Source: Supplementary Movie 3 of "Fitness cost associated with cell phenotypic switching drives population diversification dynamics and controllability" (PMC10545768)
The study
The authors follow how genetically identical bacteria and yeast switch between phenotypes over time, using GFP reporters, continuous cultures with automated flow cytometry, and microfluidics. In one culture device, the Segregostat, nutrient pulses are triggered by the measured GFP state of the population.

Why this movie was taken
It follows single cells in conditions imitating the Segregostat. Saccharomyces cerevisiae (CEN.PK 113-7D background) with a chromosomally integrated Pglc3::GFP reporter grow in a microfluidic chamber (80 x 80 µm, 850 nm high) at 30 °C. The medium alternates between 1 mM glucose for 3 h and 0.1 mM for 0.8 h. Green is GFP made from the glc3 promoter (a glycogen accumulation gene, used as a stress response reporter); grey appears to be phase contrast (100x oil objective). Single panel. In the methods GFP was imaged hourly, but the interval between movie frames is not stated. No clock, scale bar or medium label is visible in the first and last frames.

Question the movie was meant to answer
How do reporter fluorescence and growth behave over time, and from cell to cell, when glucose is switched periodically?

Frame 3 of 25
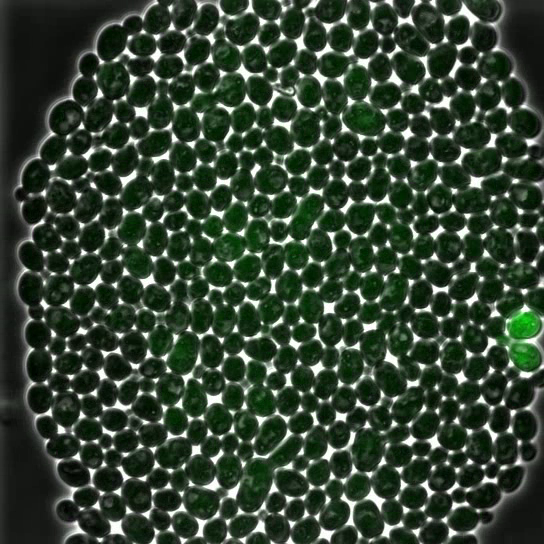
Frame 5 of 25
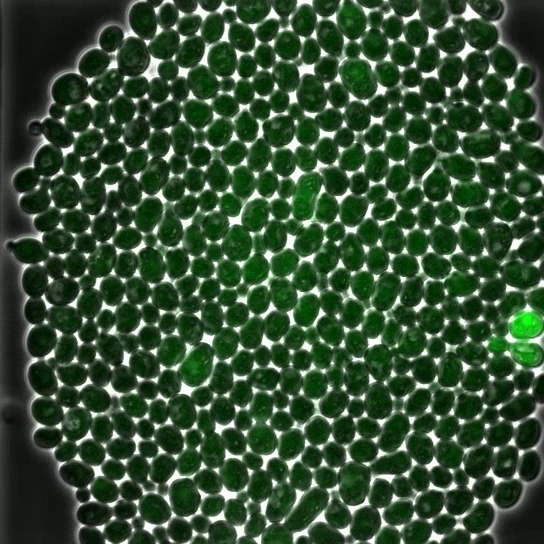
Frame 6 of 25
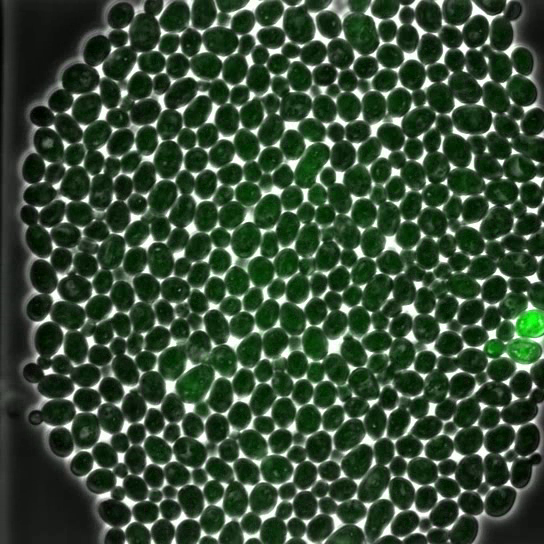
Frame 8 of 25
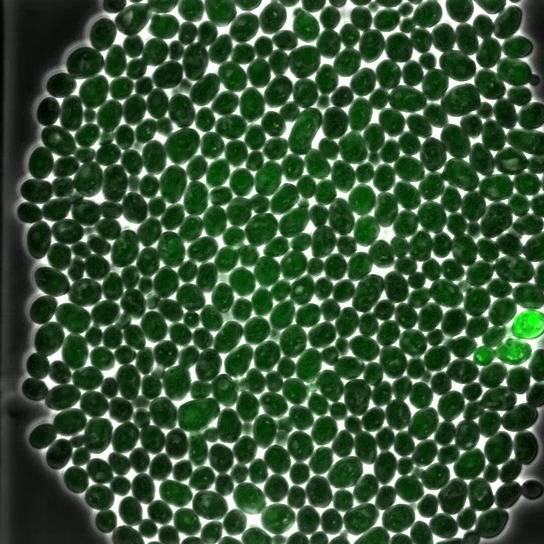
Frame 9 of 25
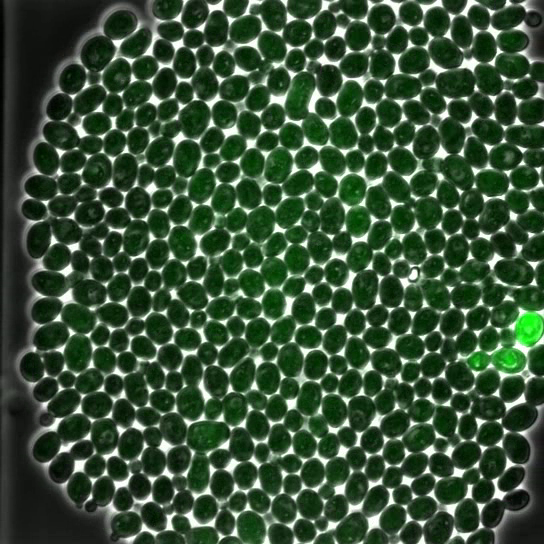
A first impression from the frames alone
The periodic GFP swing may be partly a reversible change in GFP brightness, such as cytosolic acidification at low glucose, rather than only synthesis and dilution. In frames 3, 7, 14, 18 and 22, just before most rises, almost all cells dim by about a quarter to a third in one step and their interiors look more textured. In the next frame rim and interior brighten by a similar proportion. Growth dilutes too little to explain the dips, and some non-growing bright cells dip too. A shared proportional change suggests altered brightness per GFP molecule. It is known that sugar starvation acidifies the yeast cytosol and that common GFPs dim at lower pH, so the dim, textured frame could be the low-glucose phase itself, with refeeding restoring fluorescence while late synthesis adds more. Against a pure gain change, the bright partner rose only about a quarter when the population nearly doubled (frame 19-20). A focus cycle is the main rival. Acidification is a guess; the movie cannot measure pH.

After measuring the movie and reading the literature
Starving yeast's green reporter dims before it brightens
In all five sampled dips, yeast in one packed layer lost about a fifth to a third of their green reporter signal around the time growth stalled in low sugar, then rebounded above the earlier level; part of this may be GFP briefly glowing less rather than less GFP, but the movie cannot test that cause.

The question is whether this yeast layer's green swing is all making and diluting GFP, or partly GFP glowing less. The deciding tests cannot be run here: there is no pH signal, constitutive GFP, z-stack or valve record, and frames are hourly.

The swing is real. In 5 of 5 dim frames (3, 7, 14, 18, 22) the median cell loses 20-32% of its signal, then rises 1.6- to 1.9-fold in one frame. Two constant-glucose movies show 8-9% noise and no comparable cycle; no other switched movie exists.

With no medium label, growth served as a clock. It runs near 0.10 per hour except in steps recurring every 3.8 h, the stated cycle. Merging cycles gives slow decline through feast, a trough around stall onset lasting to at least 0.65 h, recovery from about 0.85 h and a peak near 1.4 h. So the dim frames lie at or within famine, as the first reader guessed and as Fig. 4d mostly shows, although my onset lags its bands by 0.3-0.5 h.

Among 572 matched cells between 10 and 50 display units, the drop is nearly proportional, to 0.67-0.72. That argues against a shared background change, but dilution is proportional too. After extrapolating feast decline, all five dim frames keep an excess dip, mostly 10-20%. This rests on merging cycles. Within single cycles, acceleration clearly exceeds ordinary falls in only 2 of 5 dips, ties in one and fails in two. The one bright non-growing partner also dips less than its neighbours: 14%, 16% and 2%, the last two blurred by saturation.

The rise mixes a shared factor with an added amount and ends about 1.5-fold above the pre-stall level, so net GFP gain is real and larger. A reversible brightness change, which I put at 0.55, would explain perhaps a quarter to a third.

Acidification is a sensible but untested cause. The reporter is eGFP, and yeast cytosol is reported to fall from about pH 7.5 to 6 within 15 min of glucose removal and recover on refeeding, while sfGFP signal varies. Focus is unlikely because sharpness barely changes. The main rival is feast loss that accelerates late.

The source plots the dip but reads the trace as gene expression; a reviewer asked about maturation. GFP varying in starved yeast is known (PMC4914982), so this is at most a new case of a known kind. Imaging constitutive eGFP every few minutes would decide it.

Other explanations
1) Dilution plus feast loss that accelerates late, no brightness change (0.3): favoured by the within-cycle test (3 of 5 dips not clearly beyond ordinary falls). Against: fold is flat from 3.45 to 3.65 h (23.6, 23.6) then 17.4 at onset, but these are different cycles. 2) Focus cycle (0.07): sharpness changes only a few per cent and is if anything higher in dim frames; defocus should not remove a third of interior light (inference); no z-stack to exclude it. 3) Lamp or exposure fluctuation (0.04): 8-9% noise in controls, and Movie 3 follows a 3.8 h cycle. 4) Additive medium or flavin background (0.04): would give a constant difference; drops scale with brightness (-3.6 units at 10-15, -14.0 at 40-50). 5) Maturation or new synthesis: explains the rise, raised by a reviewer, not the preceding dip; probably co-acting. 6) Shrinkage or crowding: would concentrate GFP, wrong sign (inference).

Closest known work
Nearest, opened in passages: PMC4914982. Same: yeast, glucose removal and refeeding, sfGFP signal varies while a pH-stable GFP stays constant. Differs: Vph1 fusion, flow cytometry, one 30 min starvation. I did not view its figure, so the direction and size of its sfGFP change are not checked. Others opened: PMC6381139, GFP pH sensitivity in living yeast and advice to use pH-insensitive proteins; PMC6516148, cytosolic pH falls on glucose depletion; PMC8594939, single-cell pH decline in microfluidics; PMC10854032, same yeast background in dMSCC glucose cycles with an ATP sensor. Abstract only: PMC5654966, PMC4811765. Left as new: only that a promoter-reporter trace in repeated glucose cycles shows a proportional dip at famine onset that may be this known effect.

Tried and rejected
First segmentation merged cells and was replaced. Affine block tracking was unreliable in fast-growth steps; local polynomial tracking with cell matching replaced it, still matching only 94-231 cells in most growth steps. Fixed-disc tracking of bright cells drifted and was replaced by a lobe mask. I first thought stall timing refuted the idea, because growth is full entering frames 14 and 18; the 3.8 h fold placed the dim frames at the start of famine instead. Cells with unchanged area also dim (-0.37 log, 173 matches crossing onset; -0.18, 166 matches late feast), but budding mothers belong to that class and it dims in feast too, so it is not a no-dilution test. The within-cycle acceleration test was positive in only 2 of 5 dips.

